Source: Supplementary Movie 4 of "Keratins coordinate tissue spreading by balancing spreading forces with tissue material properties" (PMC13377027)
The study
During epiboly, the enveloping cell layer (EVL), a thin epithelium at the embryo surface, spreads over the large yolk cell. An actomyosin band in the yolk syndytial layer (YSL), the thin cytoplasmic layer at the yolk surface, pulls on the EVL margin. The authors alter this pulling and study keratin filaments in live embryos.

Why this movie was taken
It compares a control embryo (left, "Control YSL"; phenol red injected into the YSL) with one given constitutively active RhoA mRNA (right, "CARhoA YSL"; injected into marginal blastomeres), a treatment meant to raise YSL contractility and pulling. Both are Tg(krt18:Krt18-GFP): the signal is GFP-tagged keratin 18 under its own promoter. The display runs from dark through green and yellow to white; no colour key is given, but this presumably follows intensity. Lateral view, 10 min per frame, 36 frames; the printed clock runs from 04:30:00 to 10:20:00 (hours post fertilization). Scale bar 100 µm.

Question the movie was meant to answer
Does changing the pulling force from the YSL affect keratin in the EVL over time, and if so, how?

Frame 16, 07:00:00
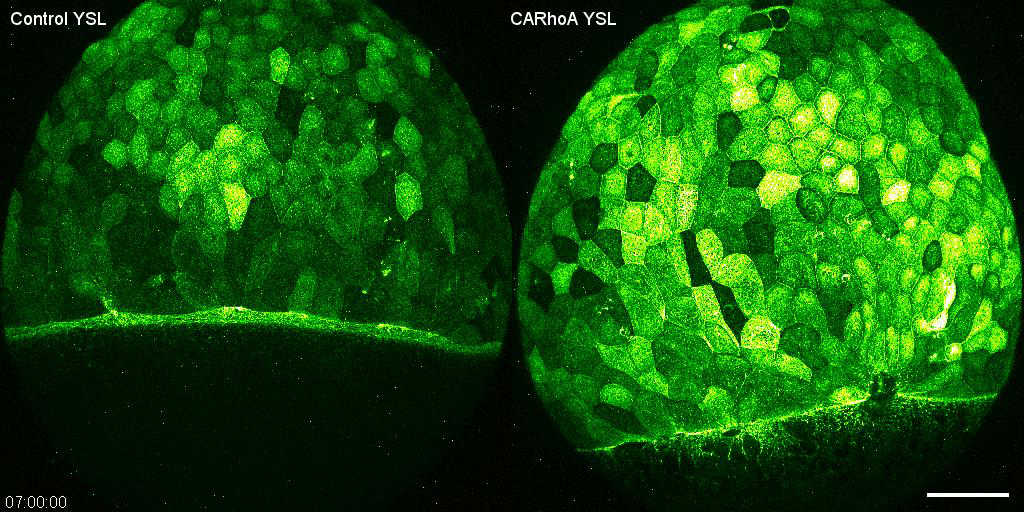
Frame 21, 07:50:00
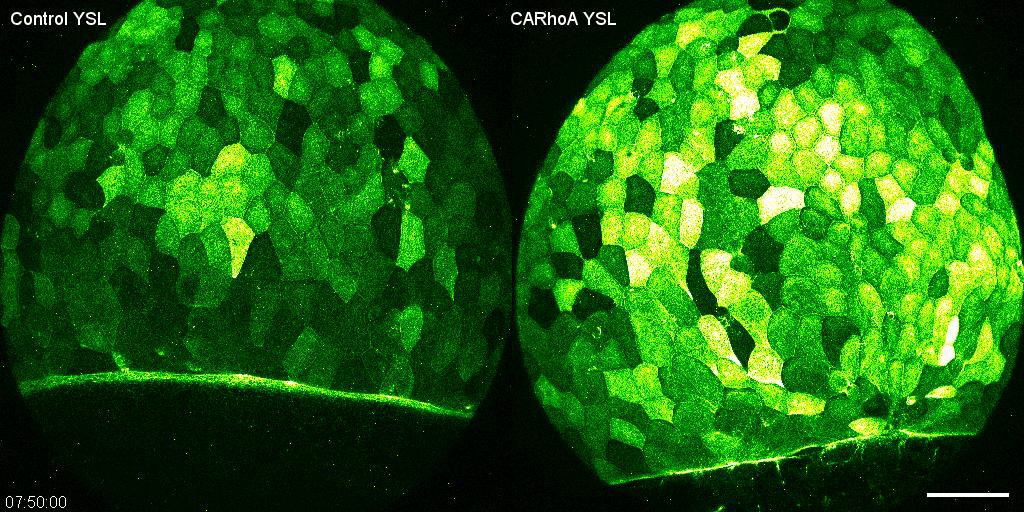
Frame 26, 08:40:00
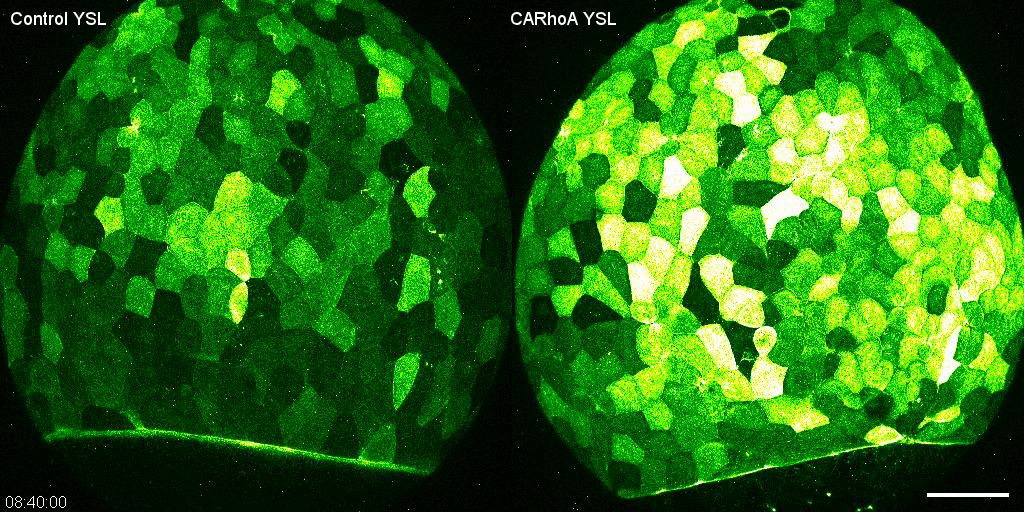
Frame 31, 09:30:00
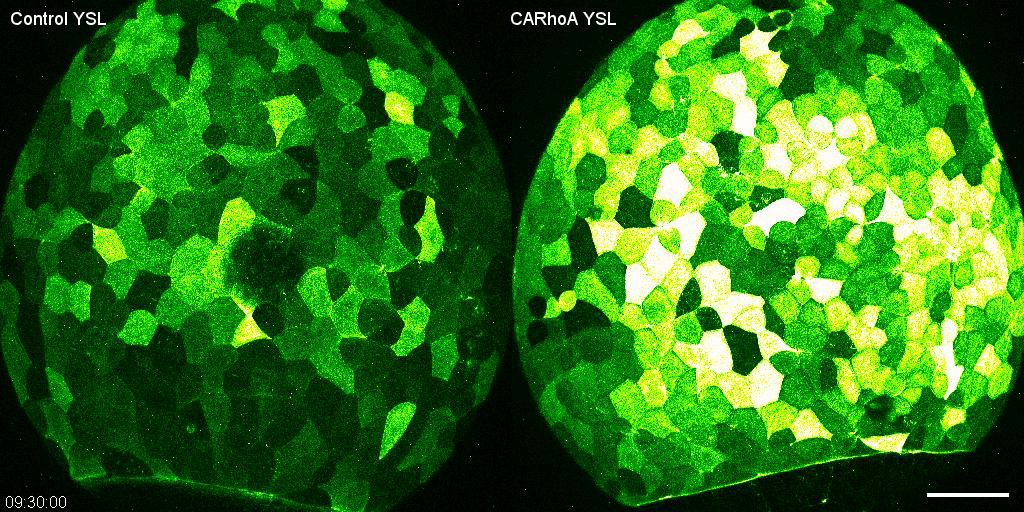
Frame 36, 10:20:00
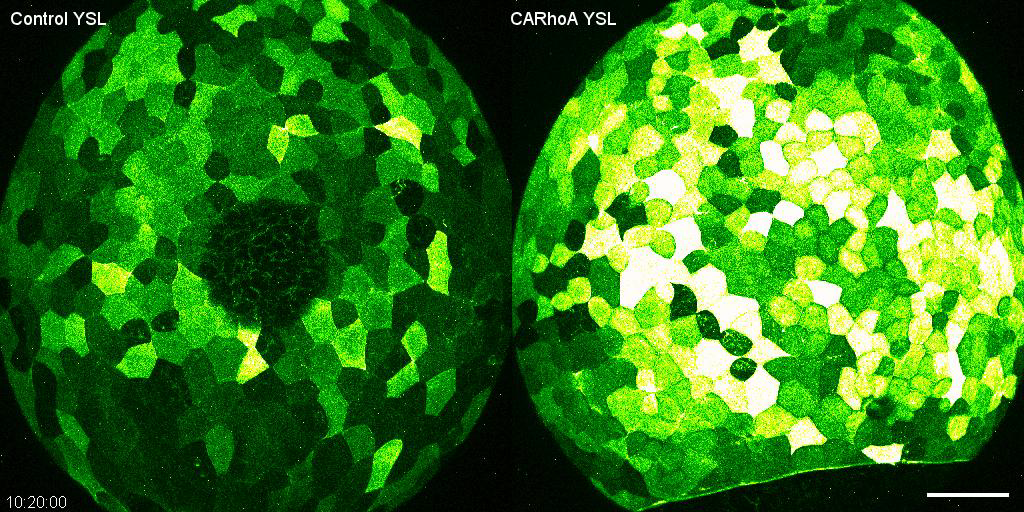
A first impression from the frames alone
Keratin keeps accumulating after spreading has almost stalled. Frames: the CARhoA margin creeps after 07:50, yet more cells approach saturation to the end; the control spreads on with little further gain. Inference: accumulation may follow sustained tension rather than strain or speed, continue by slow reporter maturation and a long-lived protein, or itself stiffen the EVL and cause the stall. Distinguishing force from deformation is central to the question.

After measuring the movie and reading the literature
Keratin keeps building up after spreading nearly stalls
In the one embryo filmed whole with extra pulling, the surface layer nearly stops spreading while its keratin signal keeps rising, but keratin also rises late in control and reduced-pulling embryos, and about half or more of the contrast with its own control comes from that control being thinned by continued stretching.

What could not be tested comes first: no movie reports tension, protein synthesis or keratin loss in CARhoA embryos, and only one whole CARhoA embryo was filmed. Cause is therefore open.

What is seen. In that one embryo the epithelium nearly stops. Its margin slows from about 1 µm/min to 0.0-0.4 µm/min after 07:50, at 44-55° below the equator, where the control still moves at about 2 µm/min. Keratin signal continues to rise: tracked patches gain 1.36-fold in brightness and 1.55-fold in area-integrated signal over frames 21-36, also where unsaturated and where not expanding. The first reader's main observation stands.

The contrast with the control is only partly right. The control is nearly flat in brightness (1.06-fold), but its tissue grew 1.34-fold and its integrated signal 1.38-fold. Dilution by spreading thus accounts for about half of the contrast. It does not remove it: CARhoA gains more in every window (2.13 against 1.87-fold over frames 16-36; 1.31 against 1.18 over frames 26-36). The control patches that expanded least even lost integrated signal, and control gain rises with expansion, which simple dilution does not predict; position and the dark disc confound this.

Other movies show that a late rise is not peculiar to CARhoA. Integrated signal rises in 5 of 5 embryos tracked: 2.46-fold in the Movie 2 control with only 13% more area, 2.13-fold in the reduced-pulling embryo beside it, and 1.72-fold in the Movie 6 control. Both Movie 2 embryos pause and rise together, so part of that rise may be imaging; the Movie 6 patches still expand slowly.

My preferred explanation, at about 55%, is a developmental build-up whose visible brightness depends on how much the tissue is stretched. Sustained tension may add to it (about 30%); the higher CARhoA gain is the evidence for that. Whether keratin stiffening causes the stall cannot be told.

The source paper plots CARhoA intensity rising to 10.5 hpf, as in control and CAMypt, reports slower spreading, argues that the keratin effect is not secondary to movement, and simulates keratin rising while speed falls. Its mean CARhoA speed shows no late stall, so this embryo is not typical of the plotted average. It shows no integrated keratin that I found. The nearest other paper opened concerns keratin bundling in stretched cultured sheets.

What is left is a caution for reading this movie: brightness alone overstates the difference between a stalled and a spreading layer. Limits: one embryo per condition, intervals within embryos, a display-coloured movie assumed linear, and flow tracking in place of cell segmentation.

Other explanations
1. Sustained tension adds to late accumulation. For: higher relative gain in CARhoA in all windows, gain in patches that do not expand, the paper's n=4 v n=5 intensity plots. Against: late rise also in control and CAMypt embryos; tension not measured; 1 CARhoA embryo. About 30% as a main contributor.
2. Slow reporter maturation or a long-lived protein. Not testable from the movies; may coexist with the best explanation. Hours of rise argue against maturation alone. About 10%.
3. Imaging artefact. Clipping would hide rather than create the CARhoA gain and no frames repeat. The control's flat brightness may be partly loss of its top from the stack. About 5% for the CARhoA rise.
Separate question, cause of the stall: keratin stiffening is supported by the paper's viscosity data and model, but bright control embryos in Movies 2 and 6 go on to cover the field, and CARhoA may disturb the YSL directly. Keratin loss in CARhoA embryos is the needed test and cannot be run here. About 15%.

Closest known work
PMC13377027 (source, opened): same reporter, treatment and movie; reports more keratin and slower spreading with CARhoA, keratin-dependent viscosity, and a model with keratin rising as velocity falls. Left over: the near-stall of one embryo and the area-integrated comparison.
PMC13558057 (opened by keyword): keratin-18 bundling in stretched MDCK sheets. Same: slow keratin response to stretch. Differs: filament reorganisation in culture, no stalled embryonic layer.
PMC13139408 (search listing only, not opened): model of EVL deformation under external force.

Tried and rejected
Foreshortening as cause of the stall: rejected. Clipping as cause of the gain: rejected. Repeated frames: none. Fixed-box intensity: replaced for the main comparison, since cells move through boxes. Automatic margin finding failed in some frames, so only positions agreeing with kymographs were used. Equal relative gain in control and CARhoA, claimed in my first draft: withdrawn after rechecking the windows in a check. Level set by pulling: not claimed from this movie, since the control of Movie 2 is itself far brighter than the control of Movie 4 (display scales may differ).

